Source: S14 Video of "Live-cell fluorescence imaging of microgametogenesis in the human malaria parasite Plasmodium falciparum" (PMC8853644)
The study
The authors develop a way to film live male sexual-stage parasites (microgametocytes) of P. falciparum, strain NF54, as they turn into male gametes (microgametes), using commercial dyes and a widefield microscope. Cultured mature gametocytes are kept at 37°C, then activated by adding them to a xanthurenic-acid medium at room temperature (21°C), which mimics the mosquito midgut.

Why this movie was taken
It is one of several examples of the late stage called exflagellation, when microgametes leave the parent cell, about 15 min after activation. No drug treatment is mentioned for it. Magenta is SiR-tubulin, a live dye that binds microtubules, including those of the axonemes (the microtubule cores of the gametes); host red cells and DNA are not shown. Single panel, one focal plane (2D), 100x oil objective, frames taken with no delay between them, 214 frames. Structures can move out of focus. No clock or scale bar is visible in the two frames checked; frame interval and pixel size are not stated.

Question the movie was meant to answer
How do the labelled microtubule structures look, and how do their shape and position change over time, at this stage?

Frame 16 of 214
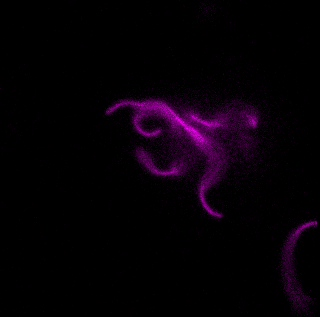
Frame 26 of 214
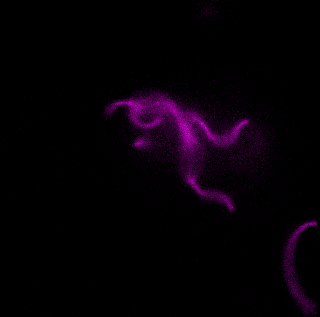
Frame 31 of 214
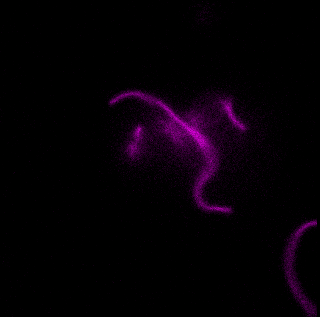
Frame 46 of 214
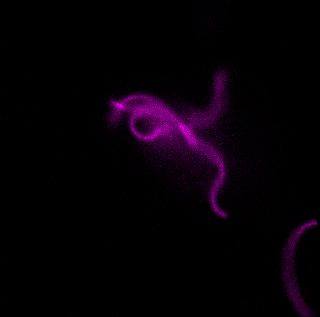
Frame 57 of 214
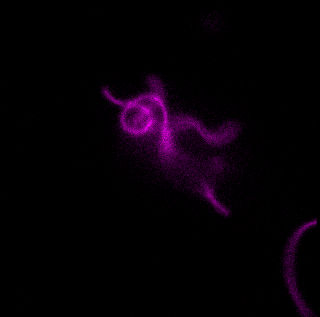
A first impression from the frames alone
One axoneme changes from an open, shape-changing hook plus a loose segment to a closed coil during filming. Frames show: at 16 and 19 an open hook lies beside the shaft with a separate cup-shaped segment below. At 25, 31 and 37 only short pieces are seen. At 43 the hook is back while the lower segment blurs. From about 46-57 a closed ring stands in its place and keeps recurring to frame 214. Known: dynein bends normally travel along an axoneme and move off its end. Inference: the separate segment may be the far part of the same axoneme, which was wound in or stuck to itself, turning a beat bend into a locked loop. If so, the film holds the locking event and the coil is not just an axoneme that never unwound from the parent cell. The alternative is a coil that existed throughout and only tilted into the plane.

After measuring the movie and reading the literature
A malaria gamete's ring was already nearly complete
In one filmed malaria parasite, an axoneme that seems to close from a hook into a ring already had the ring's size and was nearly complete about 30 frames earlier; whether its last small gap truly closed cannot be settled from one focal plane.

Exflagellating malaria parasites push out whip-like gametes whose axonemes were coiled round the parent body. In this single-plane film the first reader saw one axoneme change from an open hook plus a separate piece into a closed ring, and proposed a beat bend that had locked. The evidence is one loop in one cell. None of five other movies I opened shows such a change.

The test that would decide, the loop's 3D shape over time, cannot be run here. My substitute came out against simple tilt: the early hook is no more elliptical than the later ring, and its ridge does not clearly broaden at the gap.

The shapes are real. Hook and cup lie side by side at frames 15-22, pieces follow, the hook returns at 42-49, and a ring stands at 50-60 and 63-75.

The change is smaller than claimed. Loop radius is 13.9 px at 15-21, 13.7 at 50-60 and 13.5 at 64-75 (first two, p=0.39). Frame 18 already shows about 330 degrees. The visible arc does rise, from a median of 265 to 345 degrees (p=0.005, frames not independent), then falls again by 75-94. The ring also disappears at 76-78 and 86-89 and returns at similar size, so its absence at 23-41 is poor evidence that it had opened.

Locking is not supported. A tail leaves the ring at 66, 70, 73, 80 and 91 and what I take to be the same tail moves at 201-210. Brightness shows no lasting second turn at 65-70, though values before that are mixed. The lower segment may be this axoneme's far part: they touch at 36 and 38. But the hook's end is about as sharp as a true tip, so two axonemes or a real gap remain possible. At 42-60 extra strands pass round and across the ring, and tracing fails there.

Rings are not unusual in this study. S10 has one of similar pixel size from its first frame. Enlarging Fig 3C shows a ring of axonemes round DNA in a halted exflagellating cell, though the text does not mention it. S1 and S2 Figs show no such ring clearly. The nearest other work, volume EM of P. berghei, shows coiling before emergence (PMC10719364).

I judge a near-complete loop already present by frame 15 most likely (55%), real closure of the remaining gap 30%, two axonemes 15%. Seen: fixed radius and near-complete early ring. Untested: cause, 3D shape and any sticking. Only the live persistence of such a loop in this one cell is new.

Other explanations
(1) Real partial closure during about frames 42-60: the last 20-60 deg of gap closes, or the tail is swept round the ring. About 30%.
For: arc coverage rises; hook end is tip-like and not clearly defocused; the lower segment leaves its place around 42 while extra strands appear at upper left (45-56), at the top (57-59) and across the ring (58, 60); ring-bottom load is raised in several frames up to 64.
Against: radius unchanged; no lasting second turn at 65-70; a free tail reappears from 66, so the axoneme is not simply stuck to itself; arc coverage falls again by 75-94.

(2) Hook and lower segment are two axonemes, and the ring is partly their overlap. About 15%.
For: sharp hook end; kink where streak and cup meet at 36-38.
Against: they touch at 36 and 38; at 66 and 70 a tail of single-strand brightness (1249-1355 versus arm 1083-1131) leaves the ring tangentially.

Not separable from the best reading: the ring is an axoneme still wrapped on residual body or DNA ('never unwound'), as in Fig 3C bottom, where a ring surrounds DNA. Body and DNA are unlabelled here.

Bleaching, drift or splicing: rejected (reference axoneme about 866-1147 units at 15-75; no repeated frames).

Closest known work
PMC8853644 (source, opened): nearest. Same: axonemes coiled round the body, and a ring round DNA in a halted exflagellating cell (Fig 3C). Differs: no live loop followed over time, no size measurement, no closure.
PMC10719364 (opened at passages): P. berghei volume EM, eight axonemes coiled round the nucleus before exflagellation. Same: coiling. Differs: fixed cells, inside the parent.
PMC4150949 (opened at passages): gamete beat of about 5 and 1 beats per second; no loop result in the passages returned.
PMC2944832, PMC4835847, PMC4441282, PMC13485598 (opened at passages): motility, exflagellation or release; no ring or locked bend found in those passages.
PMC8728166 (search result only, not opened): theory of clamped motor-driven filaments.
LEFT AS NEW: only that in one live cell a near-complete loop keeps its radius for about 60 frames while a tail beyond it moves.

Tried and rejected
- Ellipse and ridge-width test of tilt: no difference between early hook and later ring; counts against tilt at 15-21.
- Edge-on streak length at 30-39: 22-53 px, not diagnostic.
- Turn counting by line intensity: no lasting doubling at 65-70, but mixed at 43-64 and limited by focus and overlap (a check failed on a software error).
- Hook-end sharpness: similar to a true tip, so it favours a real end or a steep dive.
- Tracking the tail through 41-60 by eye: identity lost in blur and overlap with the upper arm.
- Ring fits on late blurred frames (130-141, 170-189, 208 onward): poor although rings are visible by eye in several; not used.
- Free-arm bend radii: 16.7-29.4 px, too rough to rely on.

